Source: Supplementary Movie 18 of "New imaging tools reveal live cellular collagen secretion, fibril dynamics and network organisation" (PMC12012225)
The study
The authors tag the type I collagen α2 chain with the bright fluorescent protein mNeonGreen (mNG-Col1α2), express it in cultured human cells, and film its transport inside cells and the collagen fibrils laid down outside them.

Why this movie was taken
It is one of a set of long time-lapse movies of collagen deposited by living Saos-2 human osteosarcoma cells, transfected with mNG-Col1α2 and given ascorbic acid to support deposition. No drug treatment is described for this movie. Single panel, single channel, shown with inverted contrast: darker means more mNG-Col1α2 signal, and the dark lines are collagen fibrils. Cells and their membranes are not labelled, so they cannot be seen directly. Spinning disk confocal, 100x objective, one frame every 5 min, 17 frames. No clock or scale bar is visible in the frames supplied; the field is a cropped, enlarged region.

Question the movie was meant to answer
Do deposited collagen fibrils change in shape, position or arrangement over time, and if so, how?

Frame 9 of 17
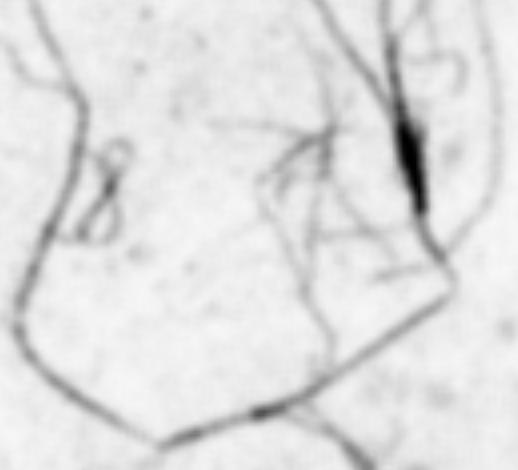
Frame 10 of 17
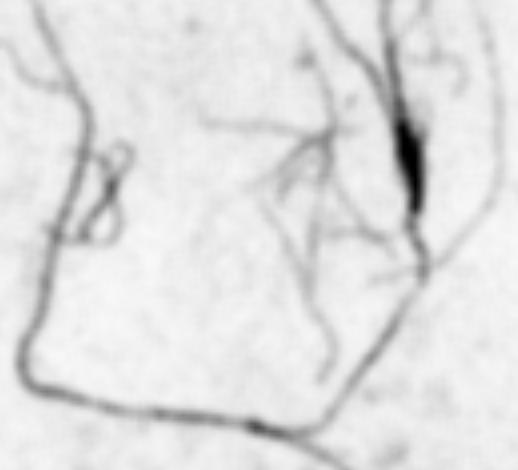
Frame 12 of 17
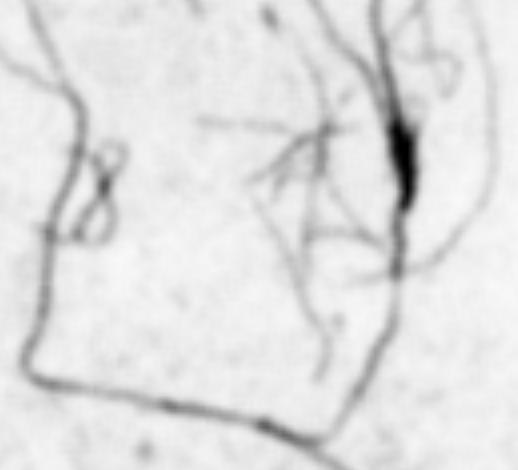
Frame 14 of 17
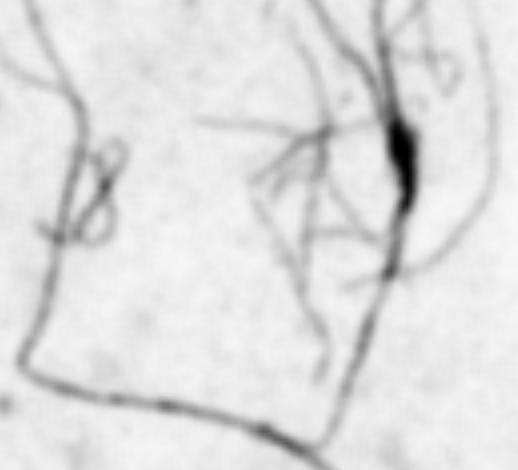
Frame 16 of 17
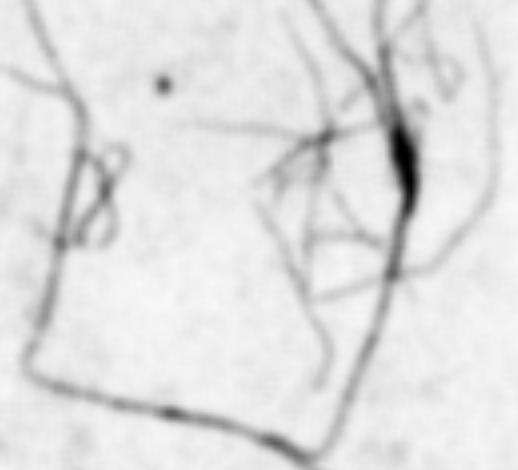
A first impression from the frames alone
The bend slips along the fibril once, then locks in both space and material. Seen: using the nearer dense segment on the run to the side-strand junction as a landmark, the fibril between bend and landmark shortens by roughly a fifth from frame 9 to 10. It then stays nearly constant to frame 17, while the bend itself moves only slightly in the field. Inference: the grip or obstacle first shifted along the collagen and then held one point for about 35 min. That is slip followed by capture, at a nearly stationary site. A fixed substrate post or matured adhesion fits this later phase better than a cell that keeps hauling, so the notes' single idea of cell traction may cover two regimes.

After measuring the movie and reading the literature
Collagen loop changes corners, then stops moving
In one filmed collagen fibril near living bone-cancer cells, two corners fade and a new one forms about 7 to 9 micrometres along the fibril within a single five-minute step, while the remaining bend shifts about 2 micrometres, and the whole loop then stays almost still for about 35 minutes.

First, the limits: this is one fibril in one 5 min interval, nothing repeats in the 4 other movies opened, and no cell, adhesion or depth is imaged, so every cause is untested.

A loop of collagen laid down by Saos-2 cells straightens into a square U. The first reader proposed that its outer bend slipped once along the fibril between frames 9 and 10, at a nearly fixed place, and was then captured.

The shortening is real. From bend to dense junction the length falls from 284 to 236 px, or 17%, and 19% with the reader's landmark. The landmark is the same collagen: its intensity pattern matches between the two frames at lag 0 with r 0.90. Projection changes of about 14 px on the left reduce the certain slip to 34-48 px. The corner then holds for 35 min with about 6% creep.

Two parts fail. Frame 8 already stood at 254 px, the later value, although its bend is broad, so frame 9 is an excursion. And the bend moved about 38 px in space while nearby collagen moved 11-21 px: the bend travelled over slowly moving material, not material through a still grip.

The corners themselves change. Over 9 trace settings the bottom kink falls from 49 to 7 degrees in this step, the right corner from 88 to 35 and later to 7, and a new right corner rises from 2 to 56 and later 88 degrees. It lies 141-171 px, about 7-9 um, along the fibril from the old one, allowing for a 30 px lag on that arm. The change was not wholly sudden, since the old right corner had been creeping since frame 6. Then the whole traced fibril slows, from steps of up to 48 px to mostly below 10 px, so the lock is not special to the bend.

I infer temporary contacts that let go, followed by a general arrest. A fixed post is weakened because the arm crosses the corner position between frames 8 and 9, but it could cross in depth. Balanced traction cannot be excluded, and a focus change affects frames 7-9.

The paper reports the straightening and two holding points; Fig 10 only sketches it and the TIFFs do not show it. Its arrows at 30 and 75 min fall on different material points by this tracking. Cell-driven bending and re-straightening is known in bone cultures (PMC6759523). What remains new is small: in this fibril, corners change before the loop stops.

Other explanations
1. Reader's slip through a near-stationary grip, then capture (about 10%). For: a real 12-19% shortening and a long-held corner. Against: the bend moved about 38 px while nearby collagen moved 11-21 px; frame 8 was already at the locked value; parts far from the bend arrest too.
2. Fixed substrate post (about 10%). For: the corner holds for 35 min and sharpens (interquartile width 32 to 20 px). Against: the arm lies inside the later corner in frame 8 and outside in frame 9, so it would have crossed the post, though crossing in depth is possible.
3. Continued cell traction at force balance (about 15%). For: straight arms, 85-90 degree corners; the authors favour force. Against: nothing here excludes it; a still shape cannot separate tension from adhesion.
4. Focus or projection effect (about 10%, raised after). For: mid-arm brightening, one plane, lags of 14 and 30 px. Against: a turn of 80-90 degrees appearing at one place and vanishing at another is too large for those lags.
5. New growth between points (under 5% for this step). Against: the dense-zone pattern persists across it (r 0.90).

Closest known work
Nearest opened: PMC12012225 (source), same fibril and straightening; it treats the corners as two holding points and does not track them.
PMC6759523 (opened by passages): GFP-collagen in bone cell cultures; a fibril is straight, deformed by local cell motion, then straight again over hours. Same kind of motion; no corner position along the fibril in the passages read.
PMC2764386 (opened by passages): pseudopods pull collagen fibres, and it cites 'hand-over-hand' movement. Same idea of temporary grips, but fibroblasts in added 3D collagen.
PMC7591588 (search entry only, a check, not opened): pseudopodia encircle collagen in fish fins.
What is left as new: only that, in this one fibril, corners change material position before a general arrest.

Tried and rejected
Withdrawn: my first claim that both corners shift as a pair by 136 and 171 px. That paired the bottom kink with the final left corner, which is an assumption; the simpler description is a vanished kink, a relocated left bend and a replaced right corner. Withdrawn: that D2 is a wrong landmark and that identity at frames 9-10 is weak (a check compared with a late average; the direct pairwise test in a check gives r 0.90). Corrected: nearby collagen moves 11-21 px, not 11-16. Maximum curvature alone was rejected because it picks the kink or trace spurs in frames 6-9. Left-bend values before frame 8 were not used (dim arm, spurs). Could not be run: membrane or adhesion label, depth, bleach marks, faster sampling. Eight literature searches gave no closer match.

